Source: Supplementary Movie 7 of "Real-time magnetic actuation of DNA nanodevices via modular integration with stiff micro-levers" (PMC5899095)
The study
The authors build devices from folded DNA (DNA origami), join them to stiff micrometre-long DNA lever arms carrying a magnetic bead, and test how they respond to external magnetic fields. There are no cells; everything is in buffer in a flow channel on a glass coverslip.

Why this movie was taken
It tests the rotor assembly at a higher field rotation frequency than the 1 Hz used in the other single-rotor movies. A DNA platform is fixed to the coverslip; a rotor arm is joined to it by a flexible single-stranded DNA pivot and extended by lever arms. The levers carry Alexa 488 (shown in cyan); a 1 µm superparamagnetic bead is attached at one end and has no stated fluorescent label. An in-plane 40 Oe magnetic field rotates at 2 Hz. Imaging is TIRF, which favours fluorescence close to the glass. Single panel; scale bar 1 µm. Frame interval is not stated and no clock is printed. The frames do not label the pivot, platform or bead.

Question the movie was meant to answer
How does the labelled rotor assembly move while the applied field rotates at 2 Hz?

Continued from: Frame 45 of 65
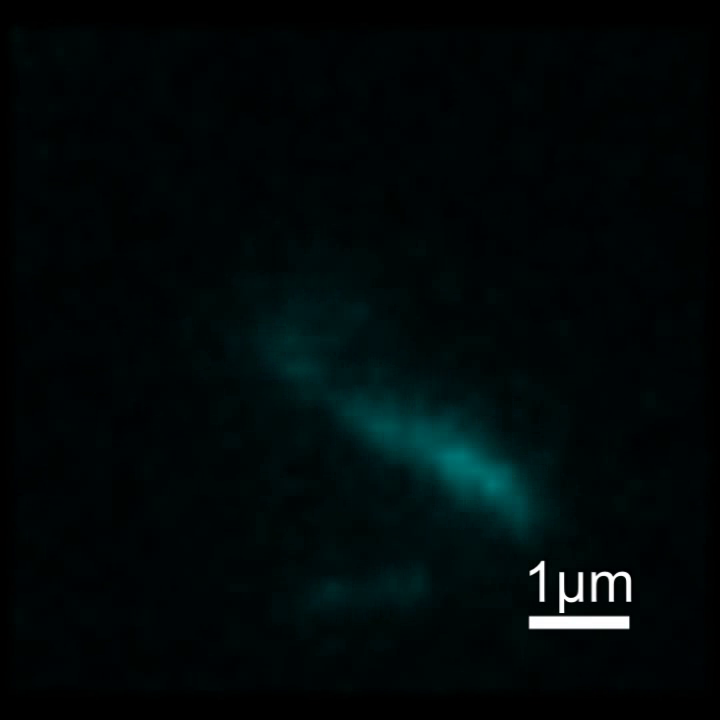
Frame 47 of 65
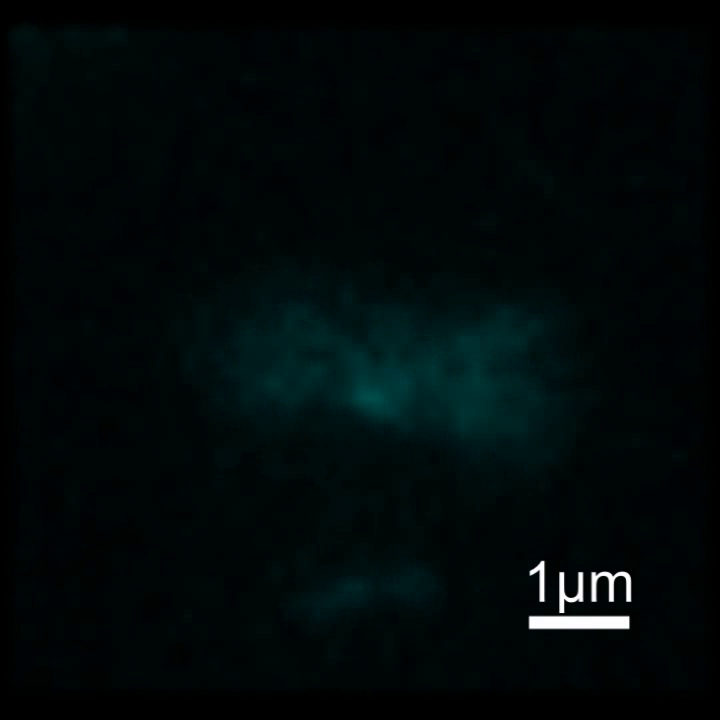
The rotor stalled for one more frame step and then broke free, confirming the stall I suspected. The longer arm first kept its angle to within about 5°, but broadened and dimmed slightly while its tip stayed back, as if it were wobbling against a hold-up rather than rigidly stuck. The shorter arm was already spread widely then, so looseness in a joint or splayed levers probably added to its fan.

In the last step both arms swung counterclockwise together, the longer one by about 30–40° by the shortest route. Its Alexa 488 signal spread into a dim fan roughly 40° wide that begins near the stalled orientation, so the arm probably swept this angle during the exposure; lifting from the glass could also dim it. Release after a pause fits torque building as the field moves ahead, or thermal escape from a contact, but the unseen bead and field leave that a guess. The neck region, now blurred, shows no large shift, so the tether probably still holds.

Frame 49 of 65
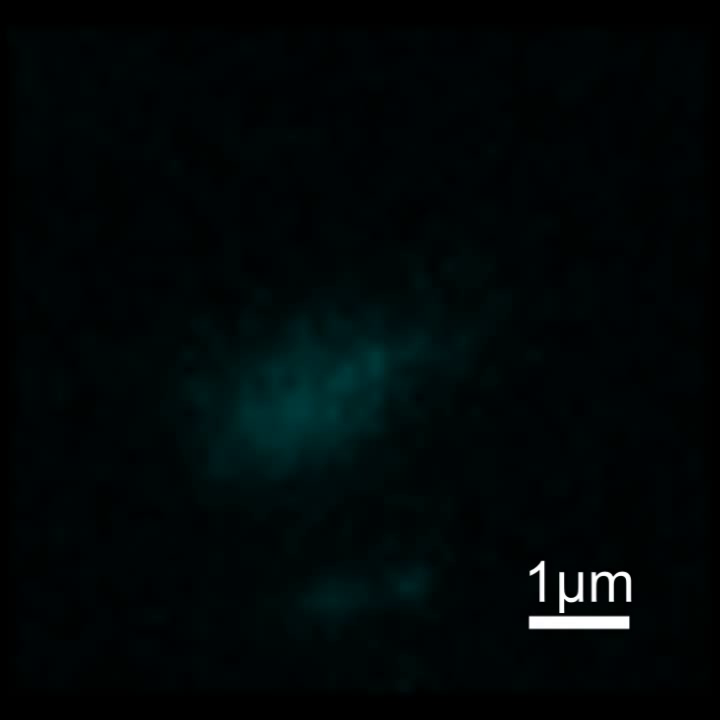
The rotor keeps turning after its release, but more slowly than in its fast stretch. Its labelled axis moved about 20–25° counterclockwise, then roughly 15–20° more, against 65–70° per step before. In the first step the Alexa 488 signal gathered into a brighter band, and the shorter arm showed a sharp leading edge with haze behind it, so it probably swept there and briefly slowed.

In the last step the longer arm, now pointing to the upper right, almost vanished, while the shorter arm stayed visible as a fan about 40° wide. Rotation about a single pivot should sweep both arms through similar angles, so blur alone poorly explains this imbalance. The assembly has probably rocked on its flexible tether, lifting the longer arm out of the TIRF field, possibly with the bead. The longer arm also faded partway through earlier turns, so such tilting may recur. The neck is hard to place but stayed within about 0.3 µm, so the tether probably holds.

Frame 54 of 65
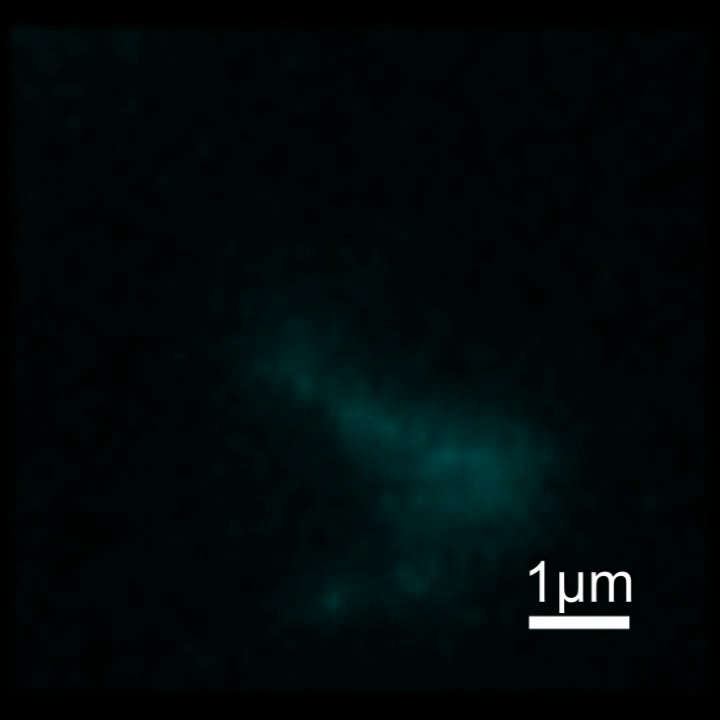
The rotor has returned to fast turning, with its longer arm covering roughly 300° counterclockwise in five steps of about 45–85°. It swung from the upper right through upright and the lower left to the lower right. Its average of about 60° per step nearly matches the earlier fast stretches, so the slow creep was a passing phase. A steady 2 Hz field would require about 85 ms per frame to match, which still cannot be checked.

The nearly invisible longer arm reappeared during this turn and became strong on the lower side, supporting reversible tilting out of the TIRF field rather than loss of a lever or dye. It swept over the stationary DNA patch and came away, leaving the patch behind.

The longer arm now has a brighter leading edge with haze behind it, as if slowing late in the exposure. It is near its last stall orientation, so a local barrier there is possible, but no new stall is visible yet. The neck stayed within about 0.3 µm where it could be seen, so the tether probably holds.

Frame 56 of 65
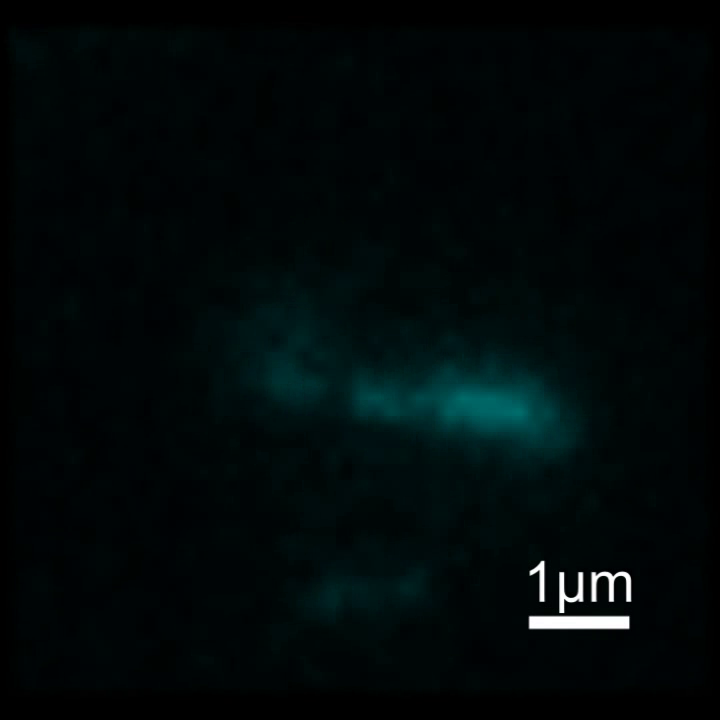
The rotor has slowed sharply again, as its brighter leading edge suggested. Frame 55 exactly repeats frame 54, so only one real step is shown, and in it the longer arm advanced about 20–25° counterclockwise, against 45–85° per step just before. Its Alexa 488 signal gathered from a broad fan into a much brighter rod about 2.5 µm long, as expected if the levers dwelt here, perhaps also settling flatter near the glass.

The arm has come round roughly one turn to the side where it last stalled, about 25° further on, with the tip again bent slightly clockwise and the short arm faint and spread. This approximate repeat revives the idea of a local barrier or sticky contact holding the outer arm back, though one the rotor sometimes passes. However, the last four main slow phases came about 10–12 recorded frames apart, once repeated frames are left out, even though the rotation between them varied, which could instead reflect periodic magnetic slippage. Without seeing the field or bead, I cannot separate these. The neck shifted by no more than about 0.2 µm, so the tether holds.

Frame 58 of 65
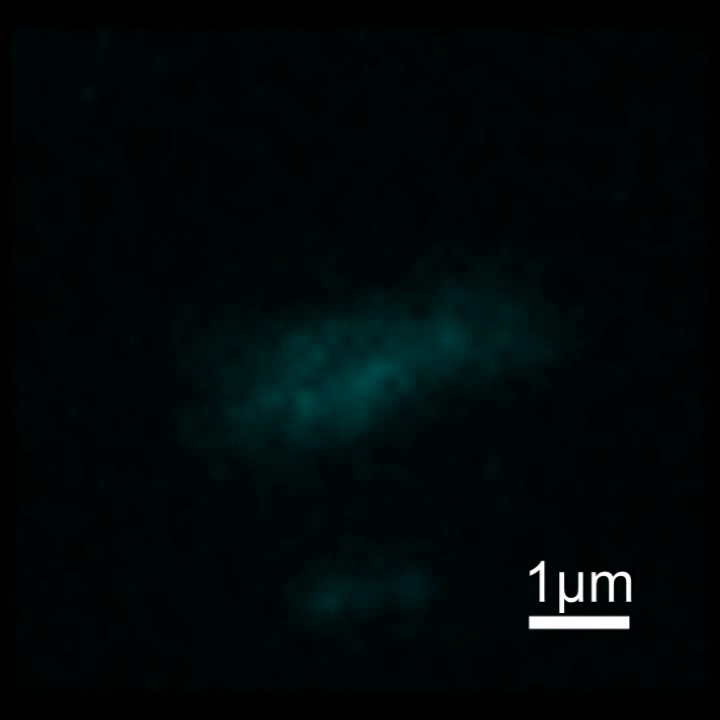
The rotor held for one more frame step and then broke free, in much the same sequence as its previous stall. The longer arm first kept its average angle to within about 5° while its Alexa 488 signal broadened and dimmed, with part of the tip still held back, as if the outer arm wobbled against a hold-up. The whole axis then swung about 25–30° counterclockwise, the longer arm rising as the shorter one dropped. Both arms spread into dim fans, probably because they swept during the exposure, and the longer arm's outer signal fell by about half, so it may also be lifting from the glass.

This release comes one turn and about ten recorded frames after the last one, from an orientation about 25° further round. Such a near-repeat fits a local contact that yields as magnetic torque builds, but periodic slippage could share this timing. Magnetic wires that slip in a rotating field rock back and forth (PMC4728338); I see no clear reversal here, though a brief one could be missed. The neck is now lost in blur, so the pivot can be placed only roughly, with no sign of detachment.

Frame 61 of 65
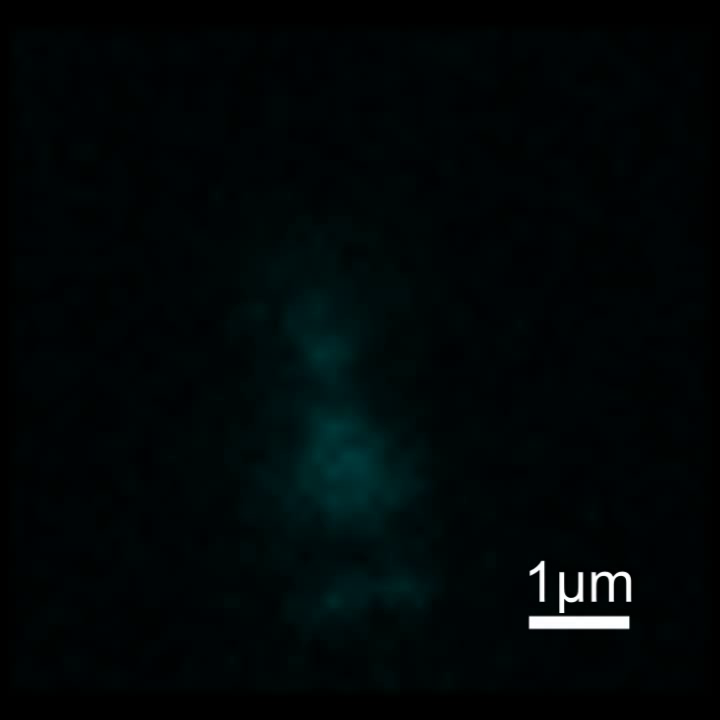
The rotor crept after its release and then swung faster, much as it did one turn earlier. Its axis moved only about 5–10°, then about 30°, before jumping 40–55° and passing upright. The two axes around that jump cross near the neck, which is visible again, so the tether still holds.

The longer arm faded while pointing to the upper right, as it did about ten recorded frames ago, and its outer part is still weak. Its outer signal fell to about a third as the short arm brightened by up to half. Blur would spread the dye signal rather than move it between arms, so the assembly probably rocks like a see-saw, lifting the longer arm out of the TIRF field.

This fading does not belong to one orientation. The longer arm was bright on several earlier passes through the upper right, and it also faded pointing elsewhere around the releases from the two upper-left stalls. It therefore goes better with release from a stall, perhaps because torque from the bead also tips the rotor while it catches up. My idea that lockstep means about 85–100 ms per frame still fits the fast stretches; an uneven turn per field cycle would need frames about half that long, and then the rotor would have outrun the field in those stretches.

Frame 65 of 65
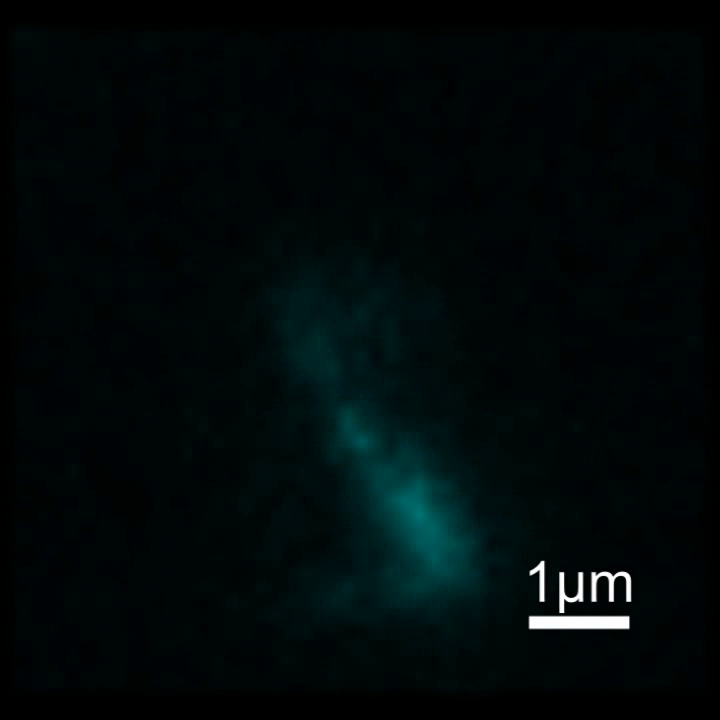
The rotor ran through another fast phase and then began to slow. Its longer arm swept about 200° counterclockwise in four steps, roughly 50°, 70°, 50° and finally 25°. It stayed faint on the left as a dim curved fan, passed over the stationary DNA patch, and re-formed as a brighter rod about 2.5 µm long pointing to the lower right. The recovered Alexa 488 signal fits less sweep during the exposure, a flatter position near the glass, or both.

The arm is back on the side where it began to slow on the last two turns, though still some 25° short of either stall. This fits one turn per roughly ten recorded frames in this late part, but the movie ends before another stall can be confirmed. The neck stayed within about 0.3 µm where it could be placed, as expected if the tether survived to the end.

Overall, the assembly rotates repeatedly but unevenly, counterclockwise as followed by its longer arm. Its fast stretches, up to about 73° per frame for eight steps, are too long for a rotor catching up with a field half as fast, so they probably show the field's own pace, with whole field cycles lost in the stalls. Whether a local contact, a barrier at the pivot or magnetic slippage causes those stalls cannot be told without the field and bead orientations.

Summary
The system is a cell-free DNA machine. An origami platform on the glass holds a rotor by a flexible single-stranded DNA pivot, and stiff Alexa 488-labelled levers join it to a magnetic bead, which probably supplies torque from the rotating field. With no clock, times are frame numbers, and frames 11, 22, 33, 44 and 55 exactly repeat the frame before, leaving 60 recorded images. Followed by its longer arm, the rotor turned counterclockwise for nearly seven turns, but unevenly. It went stop-and-go in frames 1–8, turned fast in 8–19, then stalled around 19–22, 30–34, 45–46 and 56–57. Faster turning separated these stalls, and it was slowing again at 65. Fast phases covered about 45–90° per recorded step, spreading the levers into dim fans; in stalls they gathered into brighter rods. The neck between the arms stayed within about 0.3 µm where visible, so the tether probably held throughout.

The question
Largely answered for the motion, not for its cause. The two arms swing together about a nearly fixed neck, making whole turns with fast sweeps and near-stalls rather than smooth rotation. The fastest long stretch (frames 10–19) averages about 73° per recorded step, while the whole movie averages about 42°. In a companion single-rotor movie at 1 Hz the rotor turns evenly by about 36° per recorded image. If this movie used the same camera rate, 2 Hz lockstep would be about 72°, matching the fast stretch, and the rotor completed about seven of some twelve field turns. So it probably follows the field in bursts and loses cycles by stalling; the movie's own legend also says it sometimes stalls and catches the field on a later rotation. One uneven turn per field cycle fits poorly, because the fast stretch would then outrun the field. The companion lever-only movie keeps doubling its pace from 1 to 2 Hz, so this drive frequency alone need not cause stalls. The frame interval, field angle and bead orientation remain unknown here.

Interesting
The longer arm repeatedly loses its outer signal while the shorter arm brightens (around frames 7, 13–14, 25–27, 35, 49 and 59–62). The summed signals move oppositely, so blur is not enough: the rotor probably see-saws on its pivot, lifting one arm out of the TIRF field. The last four main stalls were each followed by such a fade within a few frames, at different orientations. Moderately sure; alternating TIRF with epifluorescence, or tracking bead height, would test it.

The last two stalls came on the same lower-right side but about 25° apart, with the tip bent back clockwise, and two earlier ones came near the upper left within about 15° of each other. A transient contact or barrier could hold the arm, but two opposite sectors and several unhindered passes argue against one fixed obstacle; slippage recurring after whole field cycles could also repeat an angle. Low confidence; reverse the field, vary its frequency and strength, and record bead and field angles.

The short arm stayed fanned even when the longer arm paused (frames 45–46 and 56–57). This suggests a flexible joint or splayed levers, so torque may not pass rigidly. Moderately sure; use shorter exposures and different dyes on individual levers to separate bending from motion blur.

